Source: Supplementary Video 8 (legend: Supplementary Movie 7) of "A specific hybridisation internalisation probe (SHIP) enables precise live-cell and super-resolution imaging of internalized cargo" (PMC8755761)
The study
The authors adapt a DNA-based quenching assay to microscopy, using mouse A20 D1.3 B lymphoma cells that carry an IgM B cell receptor. Anti-IgM antibody tagged with a fluorescent DNA probe (ATTO-FIP-IgM) serves as antigen. A complementary quencher strand is meant to switch off probe still outside the cell.

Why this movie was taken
To test fast 3D live imaging. A cell on fibronectin was labelled on ice and warmed to 37 °C; quencher was added before recording. Spinning disk confocal, 20 ms exposure, 49 planes, one stack every 3.778 s. Left: raw data; right: the same data after deep-learning restoration (CARE). Top: 3D reconstruction; bottom: sum intensity projection. Turbo colours show antigen signal intensity, blue low to red high. Clock (min:s after triggering endocytosis) runs 30:02 to 32:29. Scale bar 5 µm.

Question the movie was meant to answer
Where is the antigen signal in the cell, does it move over these minutes, and how do raw and restored views compare?

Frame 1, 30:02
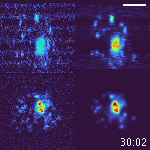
This B lymphoma cell uses its IgM receptor to capture antigen for processing. Known from other B-cell work, antigen binding crosslinks the receptors, which signal and are taken up both through clathrin-coated pits and by a clathrin-independent, endophilin A2 route (PMC8419706). Antigen then appears in peripheral endosomes that may already begin processing, and gathers over roughly 30–60 min in a cluster beside the nucleus, where it is prepared for MHC class II (PMC10649364). Here anti-IgM stands in for antigen. Quencher strand cannot readily cross the plasma membrane, so probe that still fluoresces should mostly lie inside the cell, although incomplete quenching could leave some surface signal.

After 30 minutes of warming, the cell has already gathered most of its detectable antigen, about 70% of the restored projected signal, into one compartment roughly 2 by 3 µm across, with two especially intense lobes in the projection. This is probably a cluster of endosomes near the centrosome rather than one vesicle, but no organelle marker confirms that. Dimmer puncta scattered over about 9 µm, some arching over the cluster in the 3D view, are probably peripheral endosomes or residual surface patches. The brightest of them looks adjacent to the cluster in the projection but sits several micrometres above it in the side view. The cluster and brightest puncta appear in both raw and restored data; fainter restored spots are less certain.

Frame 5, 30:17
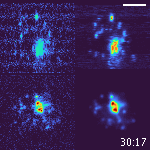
The cell keeps its antigen pool together while the whole pool shifts. Its two intense lobes persist, but it slides about 0.25 µm sideways and sinks about 0.4 µm in both raw and restored side views, whereas the bright upper punctum stays within about 0.1 µm. Drift of the stage or of the whole cell therefore does not explain the shift; cytoplasm around the pool probably moves, or the cell deforms.

A smaller carrier on the pool's flank is more mobile: it travels about 0.7 µm in the restored projection, nearly all within the first 11 s, then almost halts, while sinking about 0.7 µm. Known endosomes alternate motor-driven microtubule runs with rests (PMC3167862), so this may be a short run. However, the pool sinks over the same 15 s and a faint carrier at the lower margin slides about 0.5 µm, so shared cytoplasmic movement could supply part of it. Its average speed, near 0.1 µm/s, is slow for sustained dynein transport, but the stack interval could hide faster bursts. No punctum clearly fuses with the cluster, so antigen delivery remains unshown.

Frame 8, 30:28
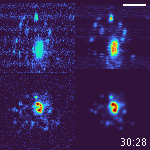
One antigen carrier at the cell's edge appears to make a fast, long move, while the central pool keeps sinking and reshaping. Away from the pool, a compact group of puncta holds its place until 30:24, then spreads apart by 30:28. A spot appears about 1.5 µm farther out as the old one vanishes, in raw and restored 3D views alike. If it is the same carrier, it moved outward at roughly 0.4 µm/s, a speed compatible with a short microtubule run, probably kinesin-driven. With one stack between positions, however, separate carriers could be mistaken for one. Outward movement would mean peripheral traffic is not simply a one-way feed to the centre.

The pool sinks a further 0.2 µm, and carriers low in the cell drift together about 0.6–0.7 µm away from it in projection, while the bright upper punctum stays almost still. Shared motion of that size probably reflects flow of cytoplasm or cell deformation rather than separate motor runs. Inside the pool, the curved bridge of signal between the two lobes strengthens from 30:17 to 30:28. Endosomes may be packing together or exchanging tubules, but this resolution cannot distinguish contact from membrane fusion.

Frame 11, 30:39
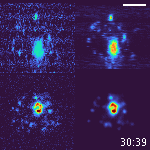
The cell's antigen pool keeps reorganising internally and stops sinking. By 30:39 antigen is arranged in a curved band around a dimmer centre. The lobe away from the bright upper punctum remains intense, while the nearer lobe has weakened modestly since 30:32. Raw and restored projections both show this, so it is probably real rearrangement of packed endosomes. The summed view cannot tell whether the dim centre is a gap between vesicles or the middle of a larger compartment.

The bright upper punctum barely moves. The flank carrier also looks still in the projection, yet in both side views it sinks about 1.1 µm toward a second flank spot that keeps its height. Because the pool holds its depth meanwhile, this looks like movement of that carrier itself, perhaps a short run along the depth axis. The spot that appeared farther out at 30:28 stays near its new position in the raw side view, which supports a lasting outward relocation rather than a flicker.

Dim signal outside the pool is now about a quarter lower than in the first stacks in the restored projection, and about a sixth lower in raw, while the pool's total is unchanged. That argues against bulk delivery; late quenching of surface probe, fading, or carriers leaving the detectable range could explain it.

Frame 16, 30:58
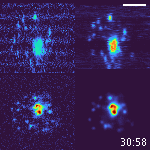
The cell lifts its antigen pool by about 0.5 µm between 30:39 and 30:58, reversing most of its earlier sinking, while the bright upper punctum keeps its height. The lobe nearer that punctum brightens until about 30:47, then slips back close to its earlier level by 30:58. The two lobes now lie along a slightly tilted axis, joined by a curved bridge, in both raw and restored projections. Because such brightness changes come and go within seconds, packed endosomes moving over one another fit better than loss or degradation of antigen.

The flank carrier stays almost fixed in the projection, yet both 3D views show it rising by about 1.2 µm, back to where it was before it sank. The spot beneath it hardly changes height, so two carriers that came close at 30:39 have parted again without lasting fusion. The rise may include movement of cytoplasm shared with the pool, but it is more than twice the pool's, so slow transport of that carrier along the depth axis is also plausible.

Peripheral puncta shift by a few tenths of a micrometre, with no traceable fusion with the pool.

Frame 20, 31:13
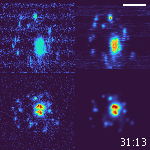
The cell reshapes its antigen pool again as two peripheral carriers appear to converge, but the 3D view argues against their fusion. These carriers lie apart in the restored projection at 30:58 and overlap by about 31:09. From the side at 31:13, they are stacked more than 1 µm apart in depth, after the upper one rose by roughly 0.6 µm. They probably moved past or above each other, perhaps on separate tracks or carried by cytoplasm.

In the pool, the lobe nearer the bright upper punctum broadens while the far lobe weakens. A dimmer waist replaces the curved bridge in both raw and restored projections, so the link looks more like temporary packing than a stable fused compartment. The pool also shifts about 0.3 µm sideways while the upper punctum and the flank carrier nearly hold position, again pointing to local movement. Both the pool and the flank carrier have stopped rising. Carriers low in the cell, which had been drifting away from the pool, now turn back toward it by about 0.5 µm, so cytoplasmic flow or cell shape change there has probably reversed. No delivery into the pool is visible.

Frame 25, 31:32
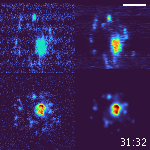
The cell's bright upper punctum is slowly separating from the antigen pool in projection. Between 31:17 and 31:32 it creeps about 0.5 µm outward in both raw and restored projections, while the pool shifts about 0.25 µm another way. At about 0.03 µm/s, this is too slow to suggest a sustained motor run. Several peripheral carriers shift in a similar direction, so slow cytoplasmic or cortical drift is likelier, though slight cell tilting could contribute. The punctum lies several micrometres above the pool, so it is not a candidate for delivery to the pool at this stage.

The two stacked carriers blur together at 31:21, are separate at 31:24, then form a linked streak again by 31:28–31:32. Repeated close passage or a tether fits this better than completed fusion. In the pool, the near lobe dominates until intense signal bridges the lobes again by 31:32, now along the side facing the flank carrier, which favours reversible packing of endosomes.

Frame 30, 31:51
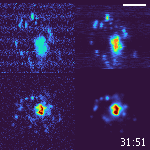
The cell's bright upper punctum stops separating from the antigen pool in projection and slides around it instead. It travels about 0.5 µm sideways over 19 s while its projected distance from the pool barely changes, so my earlier picture of gradual separation does not continue. A dim companion at a lower height moves in a broadly similar direction, while the flank puncta and lower peripheral group take other directions. Simple whole-cell drift does not fit; probably local cytoplasmic or cortical flow carries these endosomes, with any motor runs too brief to resolve.

The carriers stacked in depth draw together by 31:47 and form one compact, elongated signal at 31:51 in both restored views, with a similar shortened streak in raw 3D. This makes close contact more plausible than at 31:21, but fusion would require them to stay together.

In the pool, the strongest signal shifts to the far lobe yet stays linked to the near one, continuing the reversible repacking. No carrier visibly joins it.

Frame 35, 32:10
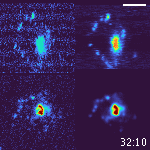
The cell's peripheral carriers separate, reverse and move through depth while its antigen pool rises only slightly, by 0.2–0.3 µm. The two carriers that seemed joined at 31:51 stretch apart by about 32:02 and are two spots almost 1 µm apart at 32:10, so their contact did not hold and stable fusion is unlikely. The bright upper punctum slides a further 0.5 µm the same way until 32:02, then returns by about as much within 8 s, in raw and restored views alike. Such a quick reversal fits a carrier pulled back on a tether, a change of motor direction, or cortical movement. Its dim companion climbs about 1.4 µm toward it in raw and restored 3D, partly in an early step and partly late, although it is too faint to follow securely between. At roughly 0.07 µm/s on average, this could be short motor runs with pauses or cortical flow.

The outlying carriers now trace a curved outline in both restored views. They probably lie just under the plasma membrane, though unquenched surface antigen would look the same.

In the pool, the near lobe fades by 32:02 and recovers by 32:10, when a curved band joins both lobes again. The flank carriers shift toward the pool and overlap it in projection, but in 3D they remain along its upper edge, so this is approach rather than demonstrated delivery.

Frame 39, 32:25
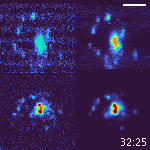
The cell again shows carriers meeting and parting. The dim companion that had climbed toward the bright upper punctum does not join it. It moves about 0.8 µm away, mostly by 32:17, and then pauses, in raw and restored 3D alike. That fits a brief microtubule run followed by a stall, although cortical flow remains possible. The two carriers that separated by 32:10 close up again from 32:13 into one compact or elongated signal, so recurring contact, perhaps through a tether or shared track, fits better than completed fusion.

At the opposite edge, a faint carrier slides about 1.1 µm along the cell margin by 32:21 and then nearly stops. The pool and several lower carriers shift about 0.3–0.6 µm in the same direction, and the pool rises a further 0.2 µm, while the high punctum hardly moves. Slight shearing or tilting of the cell could therefore explain part, but not all, of that carrier's movement. One lower group comes to touch the pool's edge in projection, but the side view places it below the pool, so this is overlap rather than delivery.

The pool's curved band straightens while the two lobes stay joined, more reversible repacking. No carrier visibly enters it.

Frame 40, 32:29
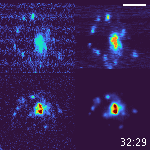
The cell ends the recording with its antigen pool intact and its two intense lobes joined across a shallow waist in both projections. Over this single 3.8 s step, most carriers move no more than about 0.3 µm, within their usual jitter, which fits paused or tethered endosomes. The companion of the bright upper punctum rises slightly but stays separate. The bright punctum looks rounder, perhaps from a small turn or closer packing of its contents, though one stack cannot separate that from noise. A faint restored spot at the bottom of the stack has no clear raw counterpart, so it should not count as a new carrier.

Across these 2.5 minutes, the cell keeps most detectable antigen in a persistent, internally shifting pool. The pool is not fixed in place: it sank about 0.7 µm by 30:47, then rose about 1.4 µm, while the bright upper punctum kept its height. Peripheral carriers move intermittently and locally. Delivery into the pool was never demonstrated, so it probably assembled largely before recording began. Restoration clarifies the carriers, but the main layout is present in the raw data.

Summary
A B cell takes up antigen through its IgM receptor. Known from other work, antigen first enters peripheral endosomes and gathers beside the nucleus over about 30–60 min for MHC class II processing (PMC10649364). By 30:02 this cell has already gathered most detectable anti-IgM into one pool, probably clustered endosomes near the centrosome, with dimmer carriers around it.

The pool persists but keeps repacking: a curved band at 30:39, two lobes with a clear waist at 31:13, a band again at 32:10 and two lobes across a shallow waist at 32:29. It also wanders. In both side views it sinks about 0.7 µm by 30:47, then rises about 1.4 µm by 32:29, while the bright upper punctum keeps its height.

Peripheral carriers pause, shift and occasionally move faster, including a probable outward run of about 0.4 µm/s at 30:28, after which the outer spot stays. Dim signal outside the pool falls by roughly a quarter in the restored view during the first 40 s without the pool gaining it. Two carriers seemed to join at 31:51, separated by 32:10, then closed up again from 32:13. No carrier visibly entered the pool, so it probably assembled before recording.

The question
The movie answers partly. Antigen signal lies mainly in one large pool, with scattered puncta around it (30:02, 32:29). It does move: the pool rearranges, sinks and rises, and peripheral carriers shift laterally and in depth. Restoration suppresses noise and sharpens puncta, while raw data independently show the pool, its changing lobes and depth, and the brighter carriers. The faintest restored spots remain uncertain.

Internal location is likely because quencher was present. In a companion recording of another cell, quencher removes over 90% of the rim signal within about 10 s, yet some puncta along the rim stay lit. Here there is no before-quencher view, membrane outline or organelle marker. The movie therefore cannot exclude residual surface signal, identify the compartment, or establish whether motors, diffusion or cell movement drive each displacement.

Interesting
1. Lower carriers move together: about 1–1.5 µm away from the pool in projection until roughly 30:55, then 2–3 µm back by 32:29. The pool sinks during the first phase and rises during most of the second, while the upper punctum keeps its height. This could be cytoplasmic or cortical flow, or rocking or shearing of the cell, but not stage drift. Confidence is good for the shared shift and low for its cause. Image membrane, actin and nucleus together, then inhibit actomyosin.

2. The pool's lobes and bridges reverse within seconds to tens of seconds, suggesting packed endosomes sliding past each other rather than one stable fused compartment. Confidence is moderate for rearrangement and low for its mechanism. Use centrosome and Rab5/Rab7/LAMP1 markers, super-resolution imaging, and photoactivated cargo to test whether contents mix; then depolymerise microtubules.

3. Carriers repeatedly meet and part, both on the pool's flank (30:39, 30:58) and at the edge (31:51, 32:10, 32:25). They may be tethered or share a track, though chance overlap is possible. Confidence is low. Image faster, with two antigen colours and labelled microtubules, to separate contact from content exchange.

